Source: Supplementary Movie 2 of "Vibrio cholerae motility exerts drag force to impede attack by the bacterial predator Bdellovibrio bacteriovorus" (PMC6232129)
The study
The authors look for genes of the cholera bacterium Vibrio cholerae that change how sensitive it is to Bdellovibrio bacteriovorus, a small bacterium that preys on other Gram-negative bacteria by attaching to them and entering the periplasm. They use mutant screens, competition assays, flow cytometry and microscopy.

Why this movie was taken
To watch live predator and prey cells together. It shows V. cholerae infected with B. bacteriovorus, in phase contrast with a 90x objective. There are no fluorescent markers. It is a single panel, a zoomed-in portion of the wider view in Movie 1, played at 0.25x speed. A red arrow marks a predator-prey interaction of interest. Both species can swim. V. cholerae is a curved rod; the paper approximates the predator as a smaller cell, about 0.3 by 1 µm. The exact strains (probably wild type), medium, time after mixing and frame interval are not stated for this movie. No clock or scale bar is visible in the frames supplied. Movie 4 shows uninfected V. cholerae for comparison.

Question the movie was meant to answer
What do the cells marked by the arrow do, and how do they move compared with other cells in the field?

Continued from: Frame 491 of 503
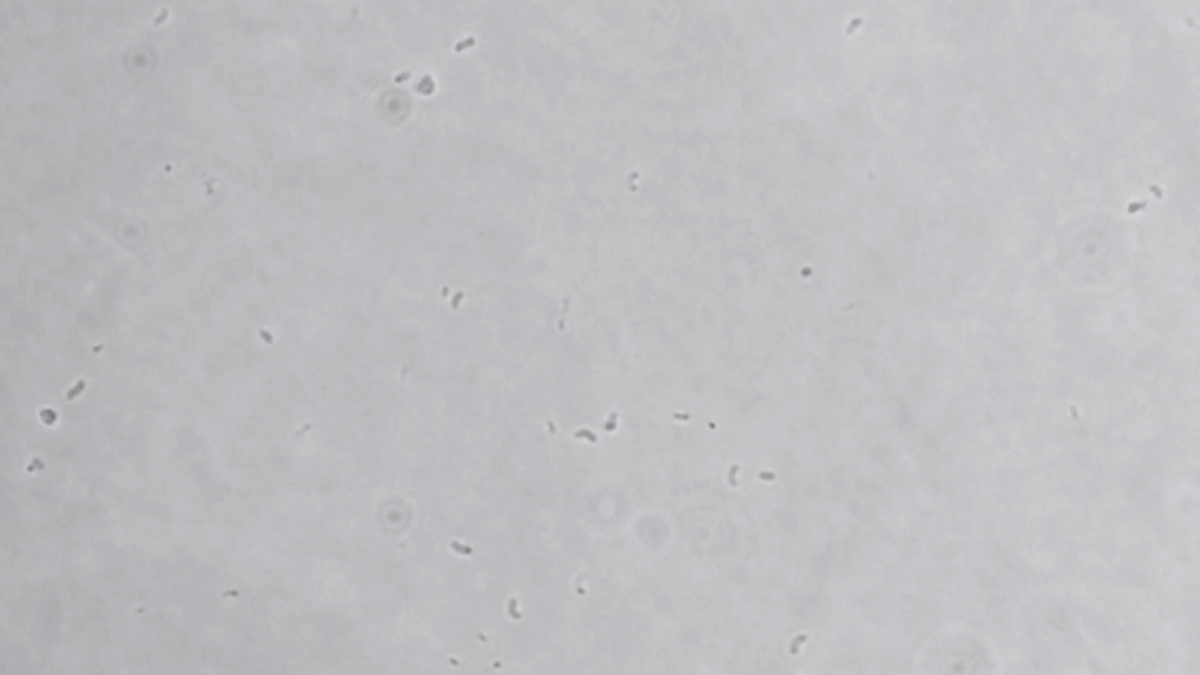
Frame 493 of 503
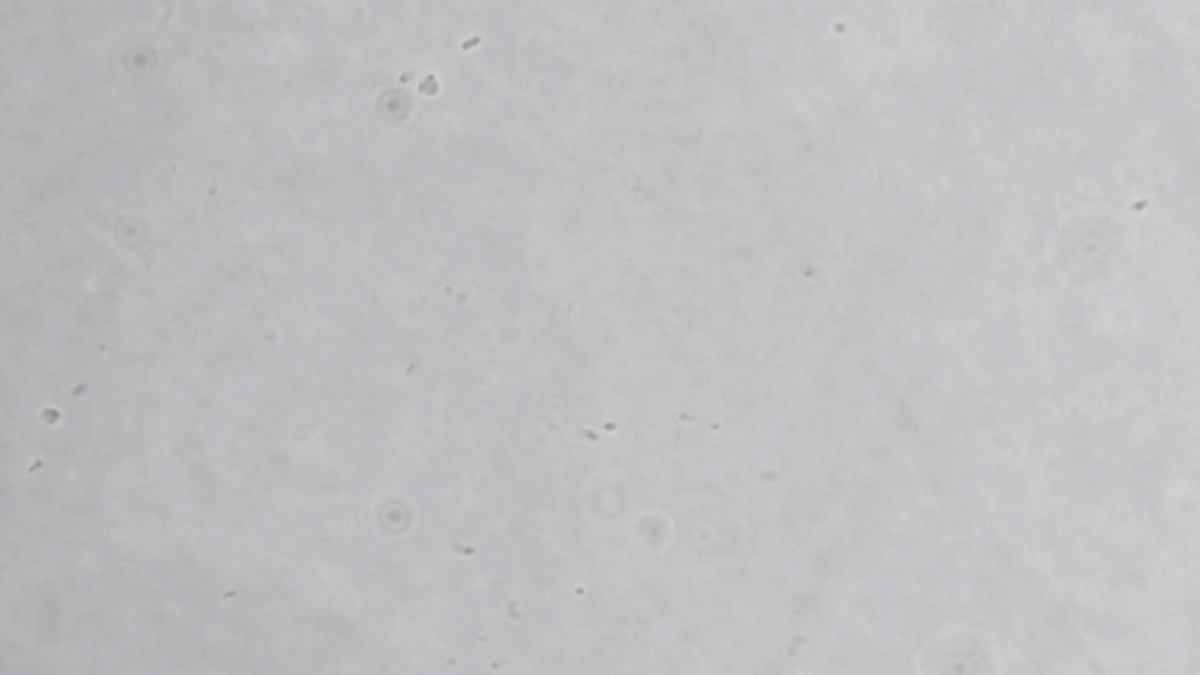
The marked body, probably, remains stalled beside the curved vibrio, with no clear advance and a narrow gap still between them. This interval therefore shows neither renewed swimming nor attachment. Its slender lobe is no longer visible and its darker lobe remains as a compact spot. I would not read that as detachment, end-on turning or bdelloplast rounding, because cells across the field fade together and several lose part of their outline, including the arch of the neighbouring vibrio. Such a simultaneous change is most likely a focus shift or compression, not lysis or a response to predation.

The two lobes' unequal persistence could mean that they differ in thickness or depth, which fits a vibrio carrying a smaller predator but also a tilted vibrio. The rounded bodies keep their contrast better than most of the slim rods, as expected if they are thicker, whether bdelloplasts or clumps. Most of the cells that remain traceable stay in place.

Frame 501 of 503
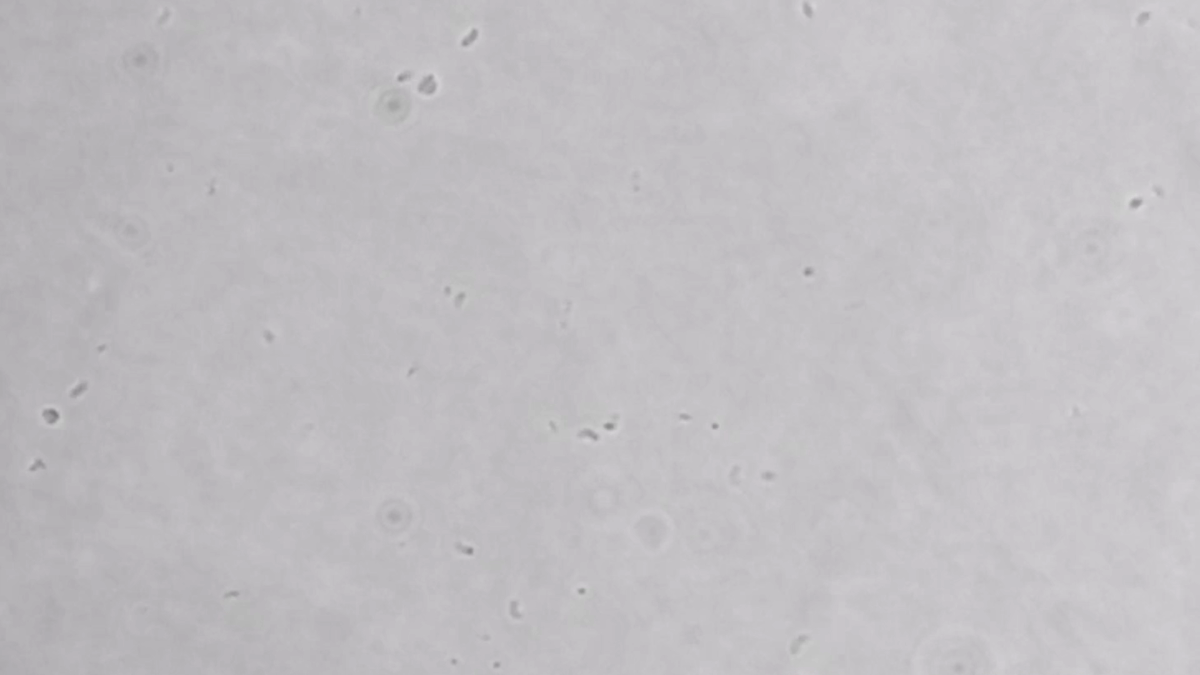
The marked body, probably, stays stalled beside the curved vibrio, while thrust still carries other cells. It shows no net travel, and a narrow gap still separates the two, so neither attachment nor capture is visible. Its slender lobe reappears, joined at an angle to the broader, darker one, then weakens again as cells across the field fade together. This return supports reading the earlier loss as an imaging change, and shows that no detachment or rounding occurred. The unequal parts still fit a vibrio carrying a smaller predator, but a tilted or dividing vibrio is not excluded.

Near the edge, a swimmer advances one to two body lengths while turning from arched to steeply diagonal, and another enters. The stall is therefore local to the marked body, perhaps from weak thrust or contact with the glass. The vibrio near the rounded body pivots steeper; since it settled there it has crept nearly two body lengths, so it is loosely held rather than anchored at one point. Overall, uneven progress with repeated turning marks the arrowed body better than turning or circling alone.

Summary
Vibrio cholerae and its predator both swim with a polar flagellum. In other work, predators collide with prey, attach, enter the periplasm and round the host into a bdelloplast. Here the marked body swims as one joined unit of two lobes, plausibly a vibrio carrying a predator. Times are frame numbers, as no clock is given; each exposure is repeated about four times. In frames 1–97 it loops clockwise around a near-stationary pair, turning repeatedly, and crosses that same pair by 153. It then circles an idle vibrio, reverses twice (about 193 and 246) and overlaps it at 257. It leaves by 321, meets another stationary vibrio by 363 and leaves by 381, turns with little progress at 411–427, advances by 449, and stalls beside a curved vibrio by 491–501. Its identity can be followed through the overlaps by shape and heading. Brief compact views reopen into two lobes, so they are probably end-on turns. No entry, lysis or lasting bdelloplast rounding is visible. Most other cells stay in place, with jitter but no drift, while a few swim.

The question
The movie answers this partly. The marked parts stay joined and swim together through repeated turns, without visible separation. Compared with other swimmers here, the marked body is slower, about 0.7 body lengths per exposure in its good stretches against about 1 for the third cell and the two-lobed rod, and it nearly stalls more often (153, 427, 461, 491). Its axis lies typically 43–44° off its path, against about 10–30° for those two. This fits misaligned thrust or added load from an attached predator. But uninfected vibrios in Movie 4 also circle clockwise, with typical axis angles of 11–42°, so turning and circling do not show predation. V. cholerae alone also slows often in mid-run (PMC8478464). The cell boundary and flagella are unresolved, so a bent or dividing vibrio remains possible. The wider view, Movie 1, shows the final stall lasting about five times the length of this clip, the body ending compact and dark beside the vibrio. Settling end-on or early rounding could each look like that.

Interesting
The marked body and the third cell curve clockwise, but after some reversals they curve anticlockwise until they reverse again (third cell 39–67 and 223–250; marked body 193–246). This could mean that each is driven mainly by a single polar flagellum near glass, whose bend flips with motor direction; forward runs of V. cholerae along the bottom surface curve to the right (PMC8478464). I am fairly confident of the flips, moderately of the cause. Two independently turning flagella might blur the pattern in a true pair. Labelled flagella on predator and prey would test this.

A vibrio that idled near the centre is the one that later pivots beside a rounded body (363–501). While pivoting it creeps nearly two body lengths, so it is probably loosely held, perhaps by pili, rather than anchored at one point. I am confident of the movement but not of the hold. Pilus and flagellar mutants would separate the causes.

That vibrio was shifted when the marked body passed and began swimming well after being overlapped (257–321). Contact might have loosened it from the glass, but the long delay makes an intermittently running flagellum at least as likely. My confidence is low. Comparing start times after contacts and without them would test this.

